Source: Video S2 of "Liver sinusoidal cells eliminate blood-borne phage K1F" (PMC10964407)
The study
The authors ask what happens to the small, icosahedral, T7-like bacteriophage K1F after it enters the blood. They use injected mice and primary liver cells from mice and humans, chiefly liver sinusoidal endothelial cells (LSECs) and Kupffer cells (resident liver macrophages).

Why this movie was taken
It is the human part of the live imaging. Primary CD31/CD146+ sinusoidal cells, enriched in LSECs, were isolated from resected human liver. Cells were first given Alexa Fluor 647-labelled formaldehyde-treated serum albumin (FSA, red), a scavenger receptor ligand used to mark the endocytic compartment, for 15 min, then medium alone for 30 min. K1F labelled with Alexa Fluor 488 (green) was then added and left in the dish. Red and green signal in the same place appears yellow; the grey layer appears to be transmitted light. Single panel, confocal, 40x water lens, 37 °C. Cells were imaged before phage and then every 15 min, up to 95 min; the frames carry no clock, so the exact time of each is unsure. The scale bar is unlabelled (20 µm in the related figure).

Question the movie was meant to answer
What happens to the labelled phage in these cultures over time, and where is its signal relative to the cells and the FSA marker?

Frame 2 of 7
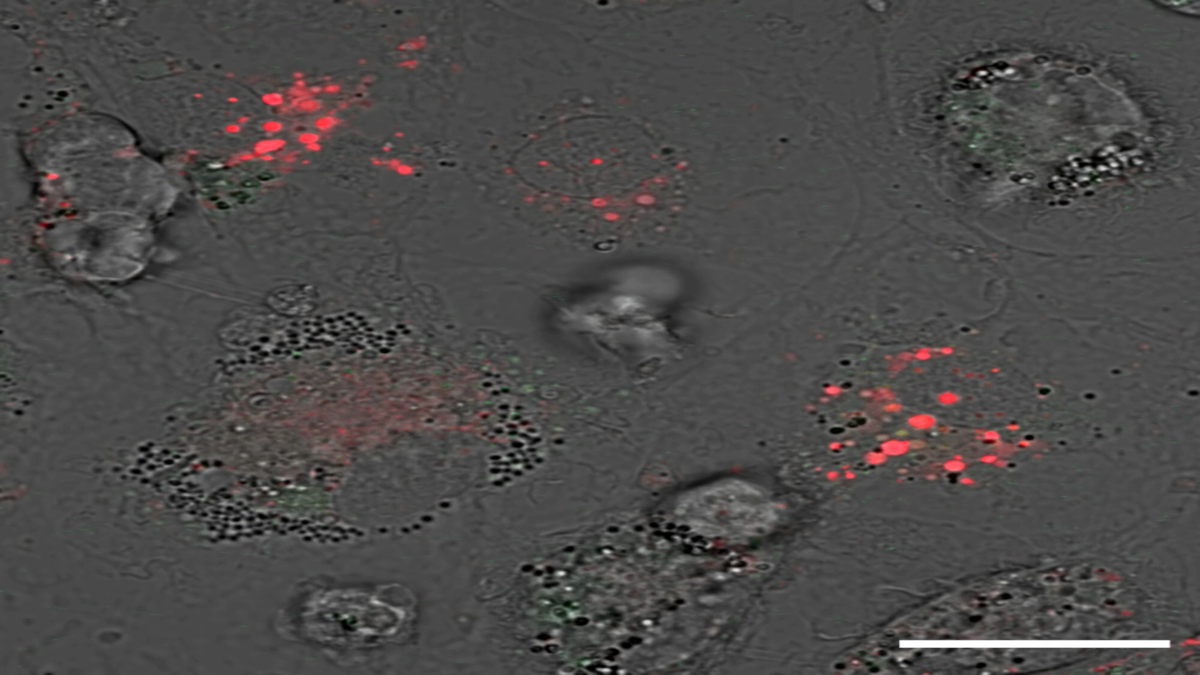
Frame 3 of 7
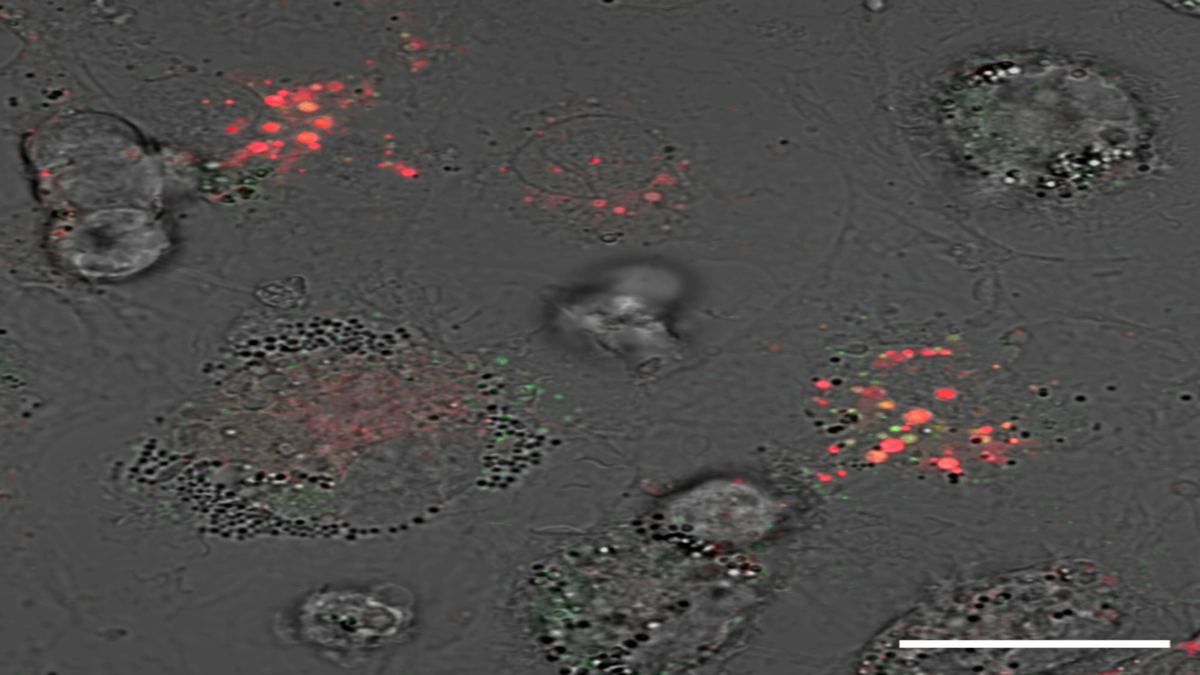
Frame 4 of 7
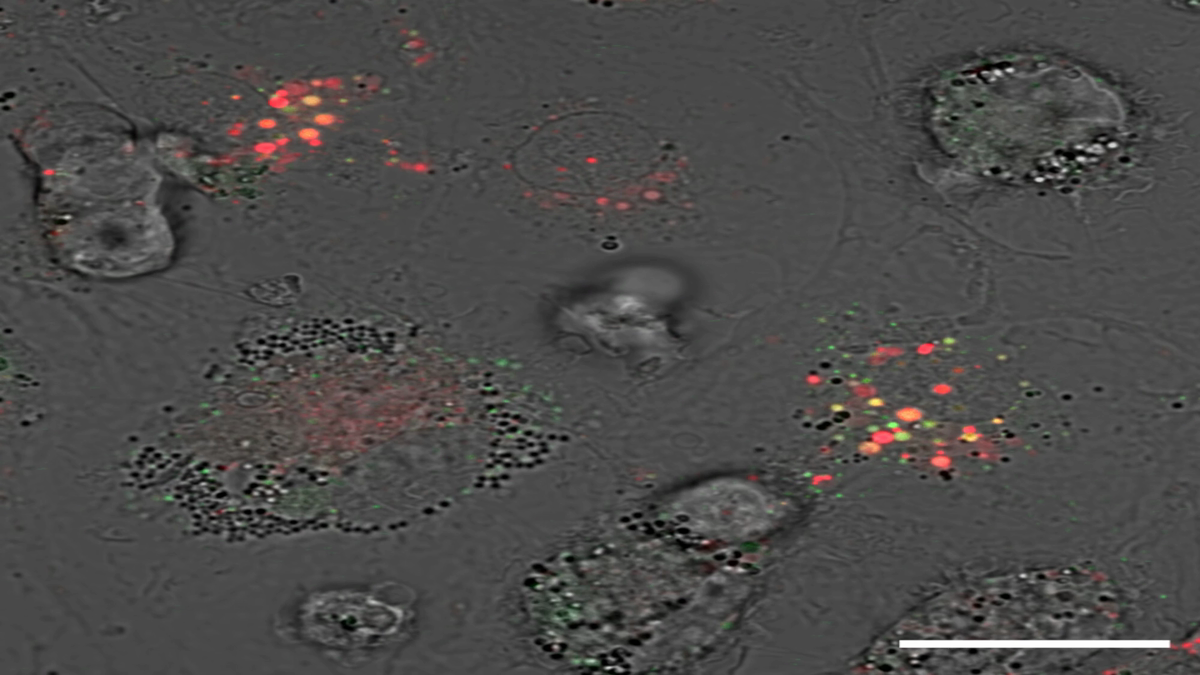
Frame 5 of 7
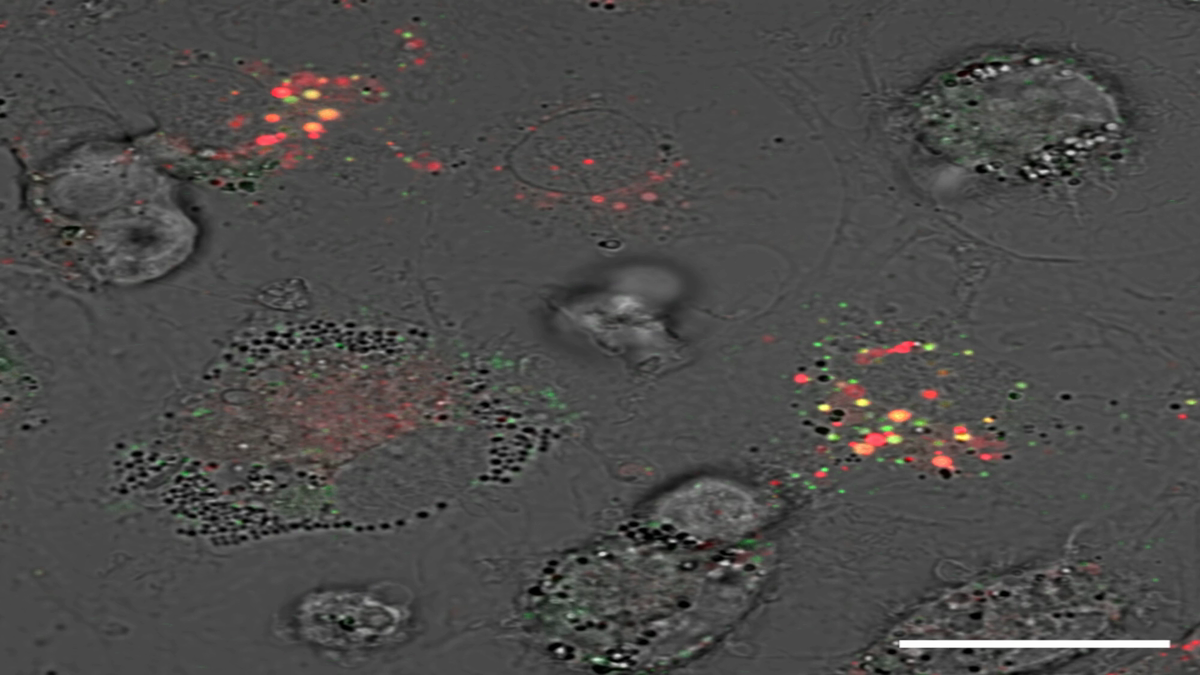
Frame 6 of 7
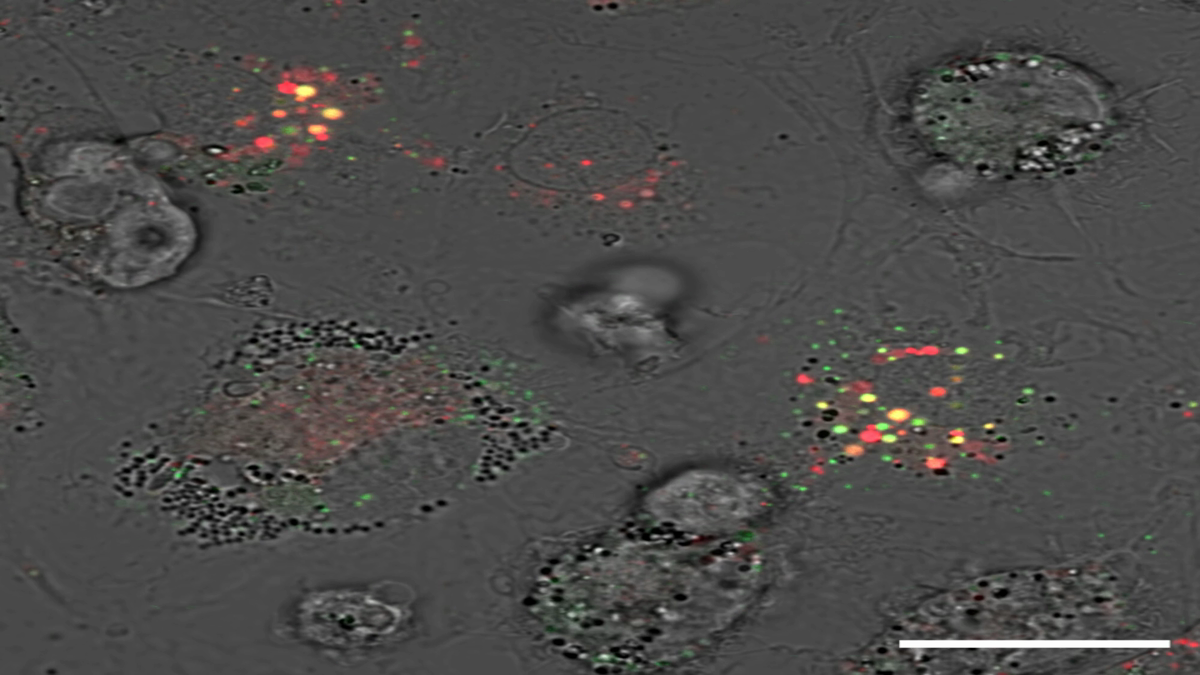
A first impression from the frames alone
Neighbouring FSA vesicles of similar starting content follow different K1F loading courses: continuous gain, early gain then plateau, passage to phage dominance, or almost none. Seen: four vesicles within a few vesicle diameters all start FSA-rich. The large central one becomes more phage-rich from frame 3 to frame 7. A lower one turns orange by about frame 3 and then hardly changes. A medium one passes from orange to yellow and ends phage-dominated. The large body between them stays almost purely FSA. The notes separate receiving from non-receiving vesicles but not the plateau and phage-dominant courses. Established: late endosomes and lysosomes exchange content by fusion and kiss-and-run, and can differ in fusion competence. Inference: the plateau vesicle may have closed to further delivery after one early window, while others stay open. The phage-dominant vesicle may also be losing FSA by degradation or content transfer. Which vesicles receive is not explained by distance, size or initial FSA alone. Vesicle identity between frames is inferred from position, and display saturation limits ratio reading.

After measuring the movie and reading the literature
Neighbouring liver-cell vesicles load phage unequally
In two human liver endothelial cells, 3 of 12 hand-followed vesicles that had already swallowed a marker protein took in almost no visible phage over the whole recording, while similar-sized vesicles a few micrometres away filled steadily.

The question is whether marker-filled vesicles in the same liver endothelial cell all receive phage alike. In the two FSA-bright cells of this movie they do not. Of 12 FSA vesicles followed by hand through seven frames, 3 stay near the phage-free value, 1 gains little and 8 gain clearly. The cause cannot be tested here: there is no stage marker, z-stack or unsaturated signal.

The cleanest pair is in the named cell. The large central vesicle rises in each step until clipping (-17, -2, 29, 64, 101, 123), while a similar-sized neighbour about 3 µm away stays between -14 and -18. Their outlines start alike and shrink alike. The second cell repeats the contrast: two large bodies stay near their starting value, one with a brief bump, while another climbs from -17 to 123.

Several results limit the claim. The lower orange vesicle slows after frame 3 but still doubles, so a strict plateau is not shown. The medium vesicle loads strongly, but its red stays near the ceiling and its green clips; phage dominance and FSA loss are not supported. Starting FSA cannot be compared because red is saturated. A stricter automatic tracker completed six tracks, none of them flat, so the flat ones depend on hand-placed centres, although position tests favour them. The mouse movie could not be tracked, and its snapshot did not show the close-neighbour contrast convincingly.

The likeliest reading is that the vacuoles differ in maturation or fusion state. The paper's Fig 4A shows human FSA bodies with and without the early endosome marker EEA1 at 45 min. But the Fig S2 legend says FSA has left EEA1 compartments by 2 h in mouse cells, so the central vesicle's late gain fits late endosome-lysosome fusion as well as, or better than, an early window left open. Chance fusion history and loss or dimming of the phage dye remain possible.

The paper reports rising bulk colocalisation, and Figs 5D and 5E display red and yellow bodies together, without following single vesicles. Near-complete overlap in mouse cells at 24 h argues against permanent closure. The nearest earlier study gave T4 phage to FSA-loaded rat LSECs and reported gradual bulk accumulation. What is left as new is the single-vesicle contrast in two human cells: a new case of known organelle heterogeneity.

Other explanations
1. Same fusion competence, chance contacts or local traffic: about 25%. For: 12 vesicles, 15-min sampling. Against: A and X1 gain in every step to clipping while B gains in none of six; fusion events cannot be counted.
2. Phage label reaches flat vesicles but is lost or dimmed (dye escape, energy transfer to dense Alexa 647): about 10%. For: clipping hides true FSA density; flat B, U and V are among the larger, fully red bodies. Against: A and X1 are equally clipped in red and bright green. Not excluded.
3. Focus, display or identity: about 5% for flat versus loaded, higher for slow versus fast. Against: B, U and V stay bright red; green in other bodies is visible over clipped red. For: C's red dips to 227 at frame 4, E shrinks from 20x12 to 14x9 px, W's red rises from 192 to 252, so focus or added FSA contributes there, and the automatic tracker did not complete the flat tracks.
4. Size: no order in six tracks (rho -0.32, p 0.54), too few to exclude. Shrinkage is alike in A and B.

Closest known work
Nearest: PMC6972739 (opened, passages): rat LSECs pre-loaded with Alexa 647-FSA, then GFP-T4 phage, imaged every 5 min; few phages in FSA vesicles at 25 min, then gradual accumulation, measured as Pearson coefficient. Same design and bulk result. Left as new: following single FSA vesicles and finding some near-flat beside loading ones, in human cells with K1F.
PMC10964407 (source, opened): same movie, bulk colocalisation only.
PMC5026700 (opened, passages): pre-loaded late endocytic organelles in NRK cells differ in pH and cathepsin activity, and cycle between endolysosome and storage lysosome. Same principle; different cells, no unequal-delivery courses in the passages read.
PMC10411645 (opened, passages): two dextran pulses test whether older lysosomes are reachable; access falls with chloroquine. Same kind of test, bulk colocalisation, epithelial cells.
PMC8186482 and PMC8635980 (abstract openings only): kiss-and-run delivery; endosome maturation imaging.

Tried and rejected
Swapped identities: not supported by position tests, though the automatic tracker completed only 6 tracks, none of them flat. Loss of focus as the reason B lacks green: rejected for B, not for the slower courses. Phage dominance or FSA loss in D: not supported, both channels clipped. A true stop in C: it still gains. Size as predictor: no relation, n=6, no power. Blob counts and neighbour test in S1: unreliable baseline, 1 of 8 close pairs, against the close-neighbour form there. Connected areas in a check for B, C and G, and profile widths of U and W where they touch, were discarded.

